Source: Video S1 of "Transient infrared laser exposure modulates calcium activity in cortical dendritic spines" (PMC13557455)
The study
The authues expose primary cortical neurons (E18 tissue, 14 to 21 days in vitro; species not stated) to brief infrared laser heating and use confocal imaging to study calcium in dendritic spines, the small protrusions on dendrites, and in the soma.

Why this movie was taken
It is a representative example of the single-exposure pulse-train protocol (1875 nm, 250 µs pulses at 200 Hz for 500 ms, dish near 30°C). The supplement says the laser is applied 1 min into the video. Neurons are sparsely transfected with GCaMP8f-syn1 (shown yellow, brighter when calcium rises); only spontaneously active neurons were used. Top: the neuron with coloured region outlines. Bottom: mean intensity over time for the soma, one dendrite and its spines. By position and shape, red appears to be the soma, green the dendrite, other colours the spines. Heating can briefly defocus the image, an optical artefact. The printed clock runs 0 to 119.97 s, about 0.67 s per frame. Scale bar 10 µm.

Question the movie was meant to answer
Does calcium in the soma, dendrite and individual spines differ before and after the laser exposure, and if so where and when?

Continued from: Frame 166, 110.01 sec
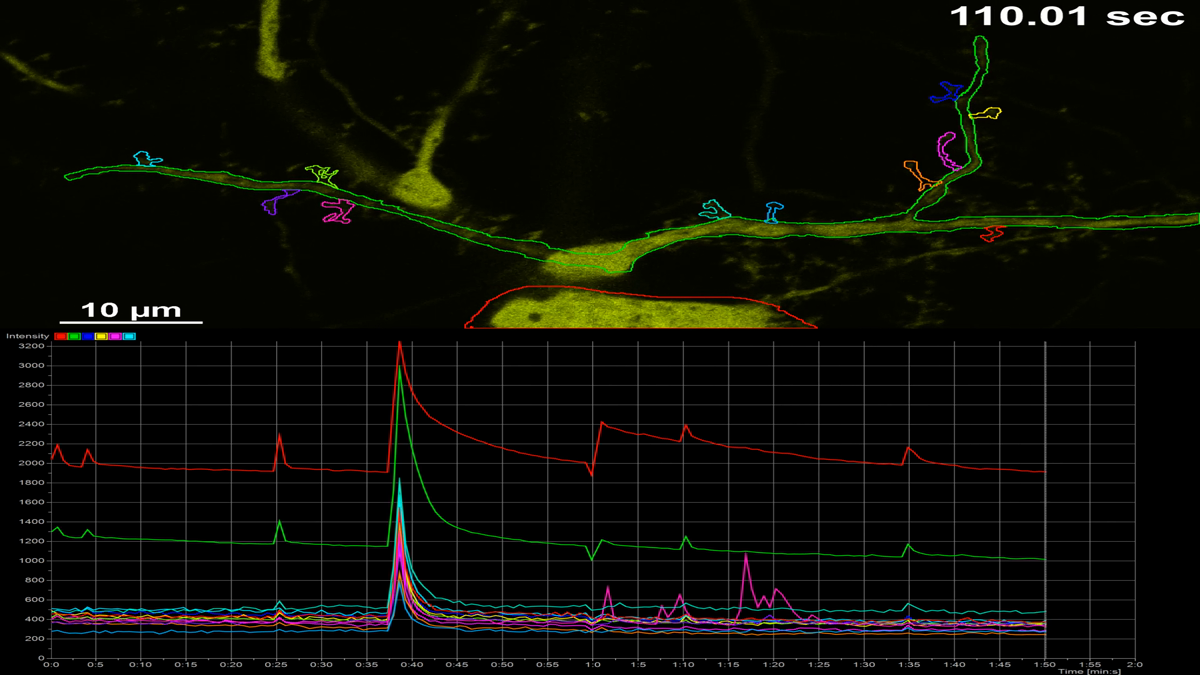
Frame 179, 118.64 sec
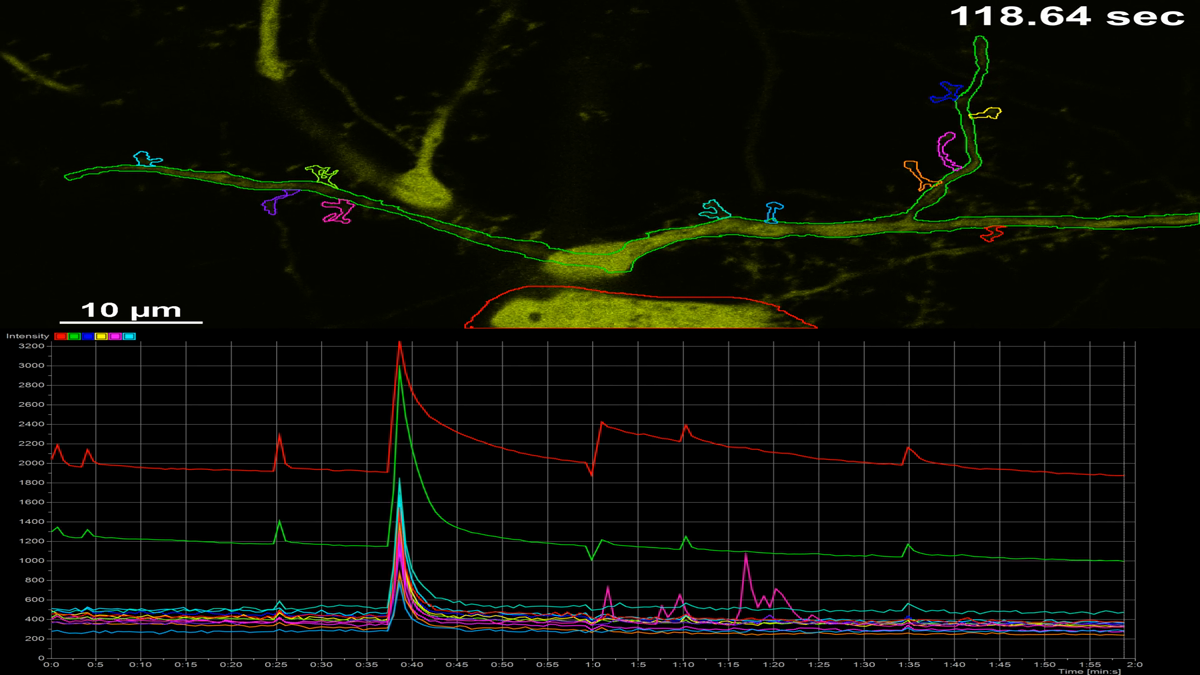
The neuron stays silent to almost the end of the recording, with no shared calcium rise and no distinct transient in any outlined spine. Soma signal slips from about 1,910 to 1,870 and the dendrite from about 1,015 to 1,000, slow losses that resemble the earlier quiet fading. The soma now lies below its pre-burst level, so most of its post-laser excess has gone, though the falling baseline could hide a small remainder. The locally active spine has been quiet for about 35 s.

The compartments therefore differed after the exposure mainly in time and place: a long elevation shared by the soma and the thick dendrite base, little lasting change in thinner dendrite, and local events first in one spine and its surroundings and later in a distal dendrite segment. Neuronal shapes remain intact, and the two later cell-wide events show that calcium entry and clearance still work. Slow clearance probably explains most of the soma's decline, because its focal pattern recovered within a few seconds of the pulses. One spontaneously active cell without a sham exposure cannot tie the local activity to heat.

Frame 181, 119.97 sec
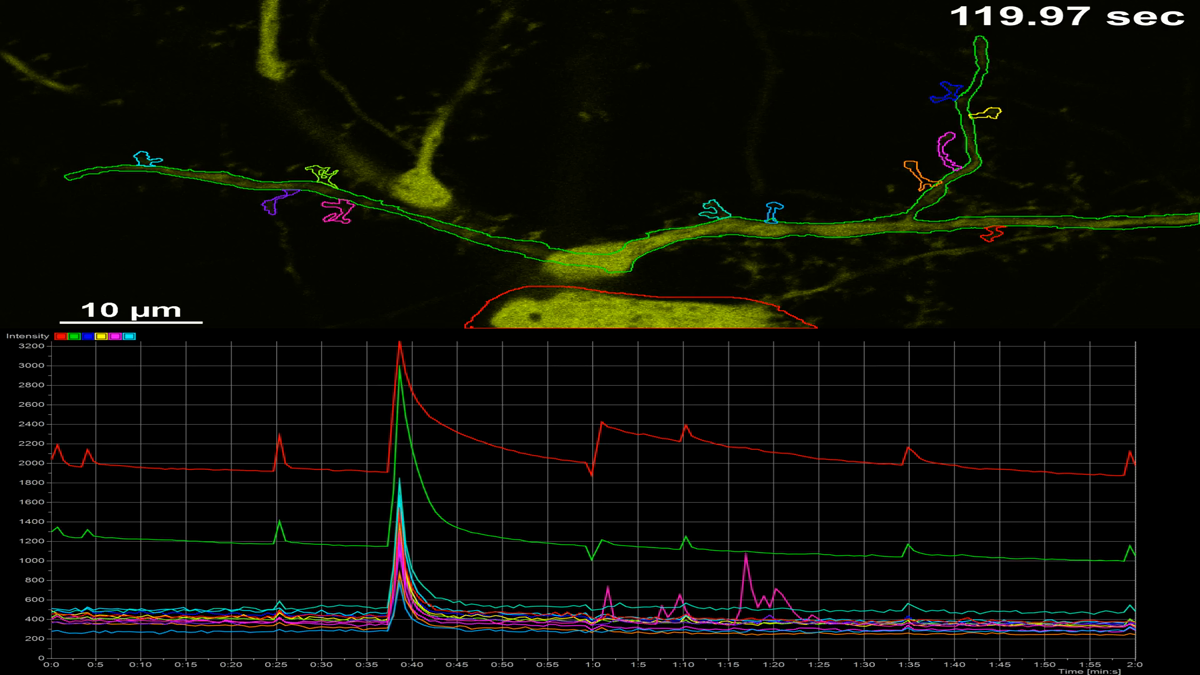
The neuron ends the recording with a third cell-wide calcium event since the laser, about a minute after it. At 119.30 s the soma jumps from about 1,870 to 2,120 and the dendrite from about 1,000 to 1,155, roughly 13% and 15%, while several spine traces rise slightly, the highest from about 470 to 540. The cell's outlines hold steady, so one or a few spikes opening voltage-gated channels again fit best. The locally active spine shows no outsized rise, so this is not its own input returning.

By 119.97 s clearance has removed about half of the soma's gain and somewhat more of the dendrite's, but the movie stops before recovery is complete.

The three post-laser events fall about 24-25 s apart, whereas pre-laser gaps ranged from 3 to 21 s. Two intervals are too few to show that heating altered the firing pattern. The event's size is within the pre-laser range, so spike-linked calcium entry appears preserved.

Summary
Spikes let calcium into the whole neuron through voltage-gated channels, synaptic input can raise it in single spines, and pumps, exchangers and buffers clear it. GCaMP8f showed small shared soma-dendrite events near 1, 4 and 25 s. At about 38 s a probable spontaneous burst roughly tripled spine calcium and filled every outlined compartment. Spines cleared fastest, then the dendrite, then the soma, which was still recovering at 59 s. At 59.75 s all compartments dipped with blurring, probably heat-induced defocus plus thermal dimming of the indicator. By 60.9 s the soma had overshot to about 2,430, and the thick dendrite base rose with it; both then declined over tens of seconds, while thinner dendrite did not stay elevated. From 61.5 to about 82 s one outlined spine was repeatedly active, peaking near 1,060 at 77 s, when the dendrite beside it briefly brightened too; a nearby spine followed at 79.5 s. A distal dendrite segment signalled alone at about 91, 96 and 101 s. Brief cell-wide events returned at 70.2, 94.7 and 119.3 s, all within the pre-laser size range. Spike-linked entry and clearance therefore survived, and cell shape stayed intact.

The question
Partly. Calcium signals differed after the exposure, and differently by compartment. The soma and thick dendrite base showed a step up by 60.9 s and a slow decline (86.11 s frame), the soma falling below its pre-burst level by 118.6 s. The whole-dendrite average showed a dip, a small rise and then its earlier gradual fade, hiding the base's elevation and brief local events. One spine gained isolated events from 61.5 to 82 s and a second showed one; the other outlined spines showed none. Before the laser the only isolated local event found was in an unoutlined process at 12.6 s. Focus shifted at 60.9 s but the soma's pattern largely recovered within about 2 s, so it cannot easily explain the long elevation. The study's other movie, of a neuron given multiple exposures, likewise shows a long soma elevation and many isolated spine events that were essentially absent before. The movies do not establish cause: in this one the burst preceded the laser by only 21 s, and neither includes a sham exposure. The 56.43, 86.11 and 119.97 s traces show the comparison best.

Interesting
1. One spine nearly tripled its calcium at 77 s, and about 8 µm of adjacent dendrite brightened with it, whereas its other events stayed in the spine. This could be a volley of glutamate release onto clustered synapses, strong enough once to recruit the dendrite. I am fairly confident it was local, but not that heat caused it. Test with faster imaging, glutamate sensors, NMDA receptor blockade and sham trials.

2. After the burst, spines cleared before the dendrite and soma. Surface-to-volume ratio and weaker buffering in spines [PMC2034355] probably set this order, with mitochondria possibly prolonging the soma's tail. The order is clear, the mechanism uncertain. Test with a ratiometric indicator, and by blocking plasma-membrane extrusion or mitochondrial uptake.

3. The post-laser elevation in soma and dendrite base seemed to decay more slowly than the burst's late tail. Store release or slowed extrusion could explain it, and residual defocus is less likely; confidence in the mechanism is low. In rat cortical neurons infrared-evoked basal calcium rises persist without external calcium but not when intracellular calcium is also chelated [PMC13481085]. Test with a calcium-insensitive reference fluorophore, z-stacks, store depletion, and blocking spikes with tetrodotoxin.

